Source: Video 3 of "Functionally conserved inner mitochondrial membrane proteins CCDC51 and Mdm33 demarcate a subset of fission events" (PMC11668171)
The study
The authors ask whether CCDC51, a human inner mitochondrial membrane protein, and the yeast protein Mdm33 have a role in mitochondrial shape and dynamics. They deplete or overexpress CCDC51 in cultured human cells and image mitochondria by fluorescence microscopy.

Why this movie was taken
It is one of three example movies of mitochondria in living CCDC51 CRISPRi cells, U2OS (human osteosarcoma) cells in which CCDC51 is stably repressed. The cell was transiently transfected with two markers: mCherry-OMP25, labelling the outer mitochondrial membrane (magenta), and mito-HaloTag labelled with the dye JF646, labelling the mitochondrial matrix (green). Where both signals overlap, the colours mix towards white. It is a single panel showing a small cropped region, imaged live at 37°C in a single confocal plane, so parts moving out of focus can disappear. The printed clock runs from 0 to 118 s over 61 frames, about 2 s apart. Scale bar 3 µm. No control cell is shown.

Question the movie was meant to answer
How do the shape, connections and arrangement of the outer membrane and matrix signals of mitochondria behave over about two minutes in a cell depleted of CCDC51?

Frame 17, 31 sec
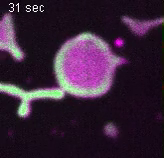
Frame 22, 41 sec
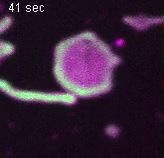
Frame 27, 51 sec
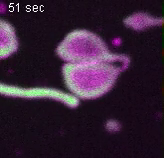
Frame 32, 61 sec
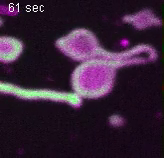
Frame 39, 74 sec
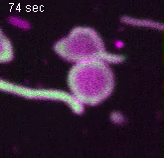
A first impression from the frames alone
A disc is split along the line to a spike already present, and the cut continues outward as a hairpin. Seen: a spike or nub sits on one side of the disc from about 23 s. Between 47 and 49 s a deep cleft opens from the opposite flank and points almost straight at that spike. By 51 s the far rim at the spike is a loop, which then advances in the same direction until about 57 s. Inference: spike, cleft and hairpin may share one cytoskeletal track crossing the disc, so the rim would be dragged or pushed along it. That differs from ordinary constriction of a tubule. The notes describe the cleft and the hairpin but not that the spike marked the exit point more than 20 s earlier. Alternatives are chance alignment, or a retracting sheet edge that stops at a stiff anchored point.

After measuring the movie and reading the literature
Mitochondrial disc splits toward an existing spike
In one flat, disc-shaped mitochondrion of a CCDC51-depleted human cell, a cleft opened on one side, crossed the disc within about four seconds and carried the far edge out as a loop, at the place where a thin spike had been coming and going for the previous 50 seconds.

No test of mechanism is possible here: cytoskeleton, ER, vesicles and DRP1 were not imaged, no control cell is shown, and the event was seen once (1 disc in this movie, 0 in 2 others).

What is seen is clear. One disc-shaped mitochondrion about 2.7 µm across carries a spike that comes and goes at nearly one place, at 0-5 s and from 21 s until the split, once reaching 0.9 µm. Between 47 and 49 s a one-sided cleft opens on the opposite flank and crosses about two thirds of the disc. An open front moves on, passes within about 2 px of the spike row at 51 s, and lies in the head of a loop that advances beyond the old rim until 55 s. Step speeds are 0.57, 0.23 and 0.27 µm/s. At 63 s the loop is gone; two lobes and a tail remain. Signal in both channels is kept across the split, so loss of focus does not explain it. The path bends by about 20 degrees, so 'a line' is approximate.

The interpretation is partly supported. When the cleft is already deep, the spike is shorter than before, so pulling at the spike probably did not start the split, at 2 s resolution. A push from the cleft side fits better. But the idea of a body inside the gap is weaker than it first looked: the gap keeps its width, near the optical limit, while its length grows from 0.39 to 0.56 µm. A stretched loop would do that. Later pulling, unzipping, or a fenestra opening to the rim remain possible; the paper itself shows holes and fenestrae in such sheets.

Alignment alone is weak. A window around one spike covers 12-19% of the far half-rim, and there were two other corners. A disc with a lasting nub in Video 1 was not cut.

The paper shows this same event in Fig. S1 E as fission of a lamellar mitochondrion, without comment on spike or hairpin in the passages read. The nearest opened paper reports that motile bacteria striking tubules cause fission; others report tension-driven tail fission and motor-driven tubulation. What is left as new is one example of a sheet cut through to an earlier spike. The decisive test is fast imaging of microtubules, ER and lysosomes with both markers, counting clefts that leave at earlier spikes, with and without nocodazole.

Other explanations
1. Chance alignment with an unrelated cut, about 25%: a +-0.25 to 0.4 µm window around one spike covers 12-19% of the far half-rim, more if any of three corners counts. For: the uncleft nubbed disc of Video 1.
2. Sheet unzipping, edge retraction or a fenestra that opens to the rim, about 20%: the paper reports perimeter holes (Fig. 1 C) and fenestrae through both membranes (Fig. 2 D), and a hole is seen at the top of this disc. For: fast opening, round front. Against: no hole at the cleft site in frames 23-25, and the rim travels about 1.3 µm beyond the spike tip.
3. Pull at the spike as initiator, about 10%: against, the spike is shorter when the cleft is already deep. Pulling from frame 27 on is not excluded and fits the lengthening loop. Time resolution is 2 s.
4. Focus change or fold, about 5%: against, conserved signal and area at the split and two lasting lobes.
5. Ordinary DRP1 constriction as initiator: unlikely for a one-sided cut across 2 µm in about 4 s; DRP1 was not imaged.

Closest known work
Nearest opened: PMC5679753 (passages read; eLife 2017). Motile Shigella hitting mitochondrial tubules push them aside or constrict them, followed in 60% of constricted cases by DRP1-dependent fission in 1-5 min. Same: a moving object can deform and divide mitochondria, in U2OS too. Different: labelled bacterium, tubules; no sheet, no spike, no hairpin.
PMC10998583 (passages read; PNAS 2024): tension pulls a thin tail that detaches; few events after nocodazole. Different: single tail, no cleft through a sheet.
PMC7478960 (passages read): KIF5B-driven dynamic tubulation. Different: no splitting.
PMC8429648 (abstract only): lysosomes at division sites. PMC10336010 (abstract only): megamitochondria engulf lysosomes under hypoxia.
Source PMC11668171 shows the event as fission of a lamella.
Left as new: one example of a cleft that crosses a mitochondrial sheet, leaves at an earlier spike and carries the rim out as a hairpin. Searches returned no title or abstract describing it; they cover open papers only.

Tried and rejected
Constant gap area as evidence for a solid body: rejected, threshold-dependent; the gap lengthens at thresholds 70-90. Pull from the spike as initiator: not supported at 2 s resolution. Focus or splice artefact: rejected. PCA of spike axis: failed except in frame 18. Solidity in Video 1: confounded by touching neighbours, not used. Statistical claim of alignment: rejected, n = 1. Video 1 small disc that becomes a tubule between 5 and 9 s: considered as a repeat, but no cleft or prior spike is visible.

